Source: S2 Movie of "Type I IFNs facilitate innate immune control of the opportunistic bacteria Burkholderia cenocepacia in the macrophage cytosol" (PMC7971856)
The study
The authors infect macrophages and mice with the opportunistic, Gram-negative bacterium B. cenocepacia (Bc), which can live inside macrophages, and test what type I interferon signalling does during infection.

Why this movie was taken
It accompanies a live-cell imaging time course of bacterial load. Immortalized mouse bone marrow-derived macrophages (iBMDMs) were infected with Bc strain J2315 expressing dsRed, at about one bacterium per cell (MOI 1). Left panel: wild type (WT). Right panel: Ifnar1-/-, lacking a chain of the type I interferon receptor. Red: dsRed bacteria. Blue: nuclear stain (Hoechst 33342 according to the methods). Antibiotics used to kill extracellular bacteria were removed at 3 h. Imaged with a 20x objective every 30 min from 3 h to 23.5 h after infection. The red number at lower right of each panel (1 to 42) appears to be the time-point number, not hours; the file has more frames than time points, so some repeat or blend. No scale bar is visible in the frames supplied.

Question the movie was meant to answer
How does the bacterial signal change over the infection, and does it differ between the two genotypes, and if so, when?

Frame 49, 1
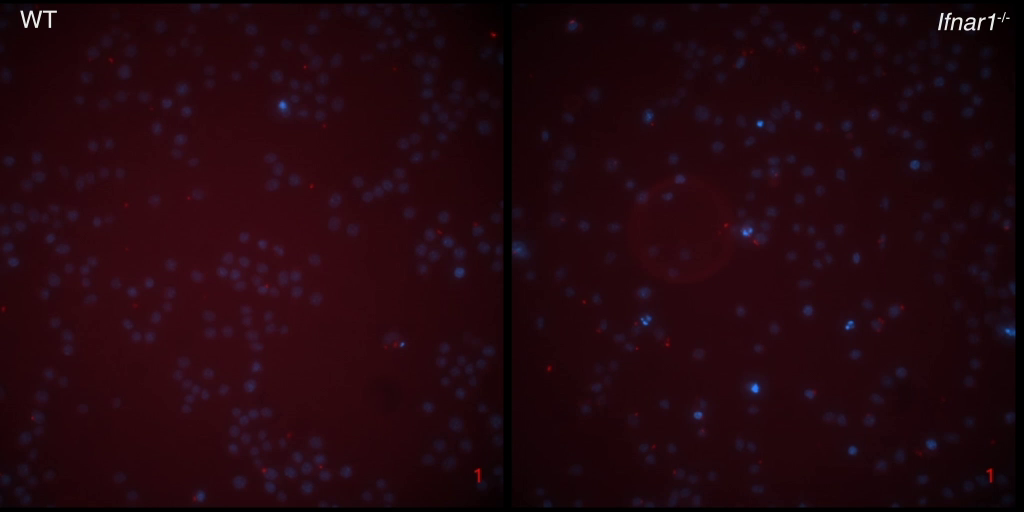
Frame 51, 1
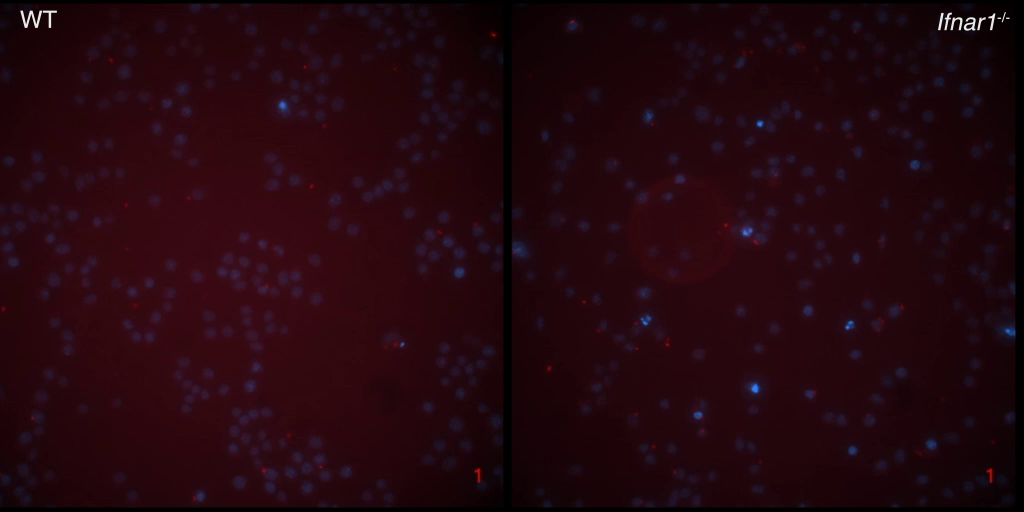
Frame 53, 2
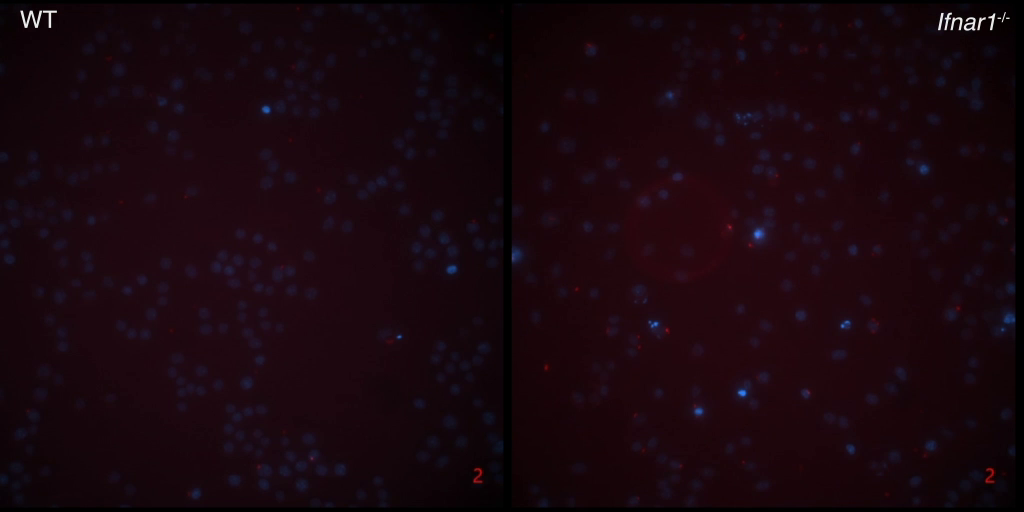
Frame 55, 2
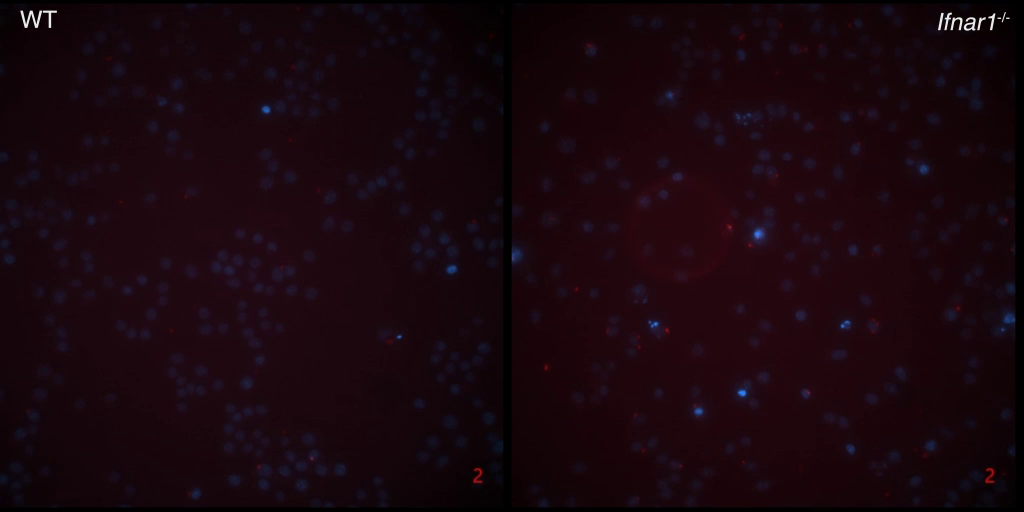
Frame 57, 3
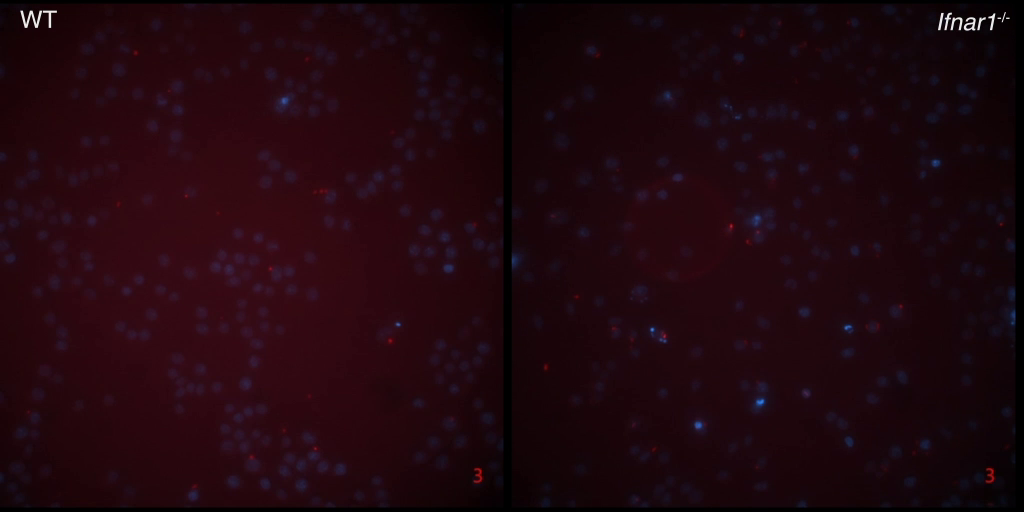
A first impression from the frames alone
A broken-up nucleus with bacteria is gradually replaced by an intact nucleus that keeps the bacteria: a candidate for transfer by engulfment of a dead cell. Seen: at 3 h this site is a tight set of bright DNA lumps. From about 4 h dsRed lies among them. The lumps then lose brightness and number, leaving one small body by about 6.5-8 h and no clear one by about 10-11 h. Over the same hours a round, dim nucleus rimmed by dsRed becomes evident in the same place. The DNA is lost while the bacteria stay and later increase. Established: macrophages engulf dead cells and digest their DNA, and this species can infect neighbours after its host dies. Inference: a living macrophage may have taken up an infected corpse, digested the host DNA and kept live bacteria. That would be a transfer route protected from antibiotic and not requiring release into the medium. Without a membrane marker, overlap of a living infected cell with unrelated debris is also possible.

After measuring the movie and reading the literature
An already infected macrophage apparently eats a corpse
In one case, a macrophage that already had bacteria beside its nucleus met a dead neighbour, whose DNA pieces spread around that nucleus and faded within about seven hours while the bacteria persisted, so the movie does not show that the bacteria arrived with the dead cell.

What cannot be tested comes first. There is no membrane or acidity marker, images are 30 min apart, and the nucleus hardly moves after contact, so internalisation is inferred. The event is single: of 19 bright-DNA sites at 3.0 h in this movie, only this one shows the full sequence, and none of 13 sites shown in the RAW264.7 movie does.

The first reader saw a broken-up nucleus give way to an intact one that kept the bacteria, and proposed that a living macrophage had inherited live bacteria from a corpse. The fading of the DNA lumps is real, but the order of events is different. At 3.0 h three things are already separate: a tight cluster of lumps, typical of apoptosis; a dim intact nucleus; and dsRed on the far side of that nucleus, about 30 pixels from the lumps. At 3.5 h nucleus and lumps touch with dsRed still on the opposite side. Only from 4.0 h do they intermix. The first reader's refuting condition, bacteria with the intact nucleus before contact, is met as far as a two-dimensional movie can show.

Lump signal falls from 3245 at 3.0 h to 624 at 8.0 h and 0 at 10.5 h. Three bodies elsewhere do not vanish, so general bleaching is not the cause. The pieces lie on both sides of the nucleus and stay close to it. The simplest explanation is engulfment and DNA digestion by a macrophage that was already infected, about 0.7 likely. Against it, some bodies fade with no infected eater in view, and one WT body sits beside an infected nucleus for 9.5 h without disappearing. Debris attached outside the cell remains the main rival.

Bacterial signal does not step up on contact and later rises no faster than in two other infected cells. Red over the corpse is slightly above background and one red spot lies near it, so a few bacteria brought by the corpse are not excluded. Antibiotic had been removed at 3 h, so protection from it is untested.

The source paper uses this movie for total load; the figures of this experiment and its cell-death figure follow no single corpse. The nearest opened paper shows that macrophages exposed to Pseudomonas also clear apoptotic cells, and infection by eating dead cells is known for tuberculosis. What is left is one apparent example with persisting B. cenocepacia. No genotype effect is claimed.

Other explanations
1. Bacteria transferred with the corpse (first reader). For: dsRed among the lumps from 4.0 h; red spot y323 x636 about 10 px from the corpse at 3.0 h; red over the corpse slightly above background. Against: dsRed beside the intact nucleus before contact; that spot is best matched at 3.5 h to spots beside the left-hand nuclei (y336 x638, y347 x639); total red does not step up on contact (1440, 1099, 1160). No bacterial gain from a corpse could be identified at any of 19 sites. Main source: 0.08; small added contribution not excluded. Antibiotic was removed at 3 h, so antibiotic protection is not tested.

2. Debris stuck to, or lying over, an infected cell, dispersing or degrading outside it. For: no membrane marker; bodies elsewhere fade without a visible infected eater, and y327 x847 passes an infected cell and leaves. Against: pieces appear on both sides of the nucleus and stay close for 6 h. 0.18.

3. The infected cell's own nucleus fragments and recovers. Against: two separate DNA objects at 3.0 h. 0.02.

4. Bleaching, drift, focus or scaling. Against: persistent bright bodies, drift under 1 px, reference nuclei. 0.02.

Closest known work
Nearest, opened by passages: PMC7841155. Mouse BMDM ingest P. aeruginosa and apoptotic cells, and after bacterial processing take up more apoptotic cells. Same: bacteria-experienced macrophages clear corpses. Differs: there bacteria are rapidly killed. Left as new: one apparent example with a persisting B. cenocepacia load in an Ifnar1-/- cell.
PMC13645013 (opened by passages): macrophages sort bacteria and apoptotic material taken from bacteria-laden corpses. Differs: bacteria start on the corpse.
PMC5319838 (opened by passages): time-lapse of macrophages internalising dead Mtb-infected cells, then often dying. It is the proposed transfer route; here the eater was already infected and its nucleus stayed intact at least to 11.5 h.
PMC4509513 (search abstract only): recruited macrophages engulf infected apoptotic macrophages.
PMC4786427 (search abstract only): Francisella and Salmonella pass between macrophages by trogocytosis.
No B. cenocepacia efferocytosis paper came up; the search was limited.

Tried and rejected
- First quantification gave no output; redone in a check.
- Red minus green as a test for bacteria inside the corpse: rejected, cyan lumps suppress it.
- Co-movement of lump and nucleus: not discriminating.
- Fading as a test of digestion by an infected cell: weakened, since bodies also fade with no infected eater visible (S2 y124 x760; S1 y353 x579, y107 x604, y403 x610).
- Corpse uptake boosting bacterial growth: red-only rises about 4-fold from 4.0 to 15.5 h in the focal cell, about 6-fold in a nearby infected cell and about 8-fold in a WT infected cell. No sign of a boost; n = 1, 1, 1, with different region sizes.
- Partial repeats: y388 x755 accompanies a nucleus with its own dsRed spot and shrinks, but one body persists; y233 x745 breaks up among crowded nuclei and the eater cannot be assigned. Neither is counted.
- Tracker values at crowded sites jump between objects and were not used; bright-body counts in a check included panel labels and were replaced by the masked survey in a check.

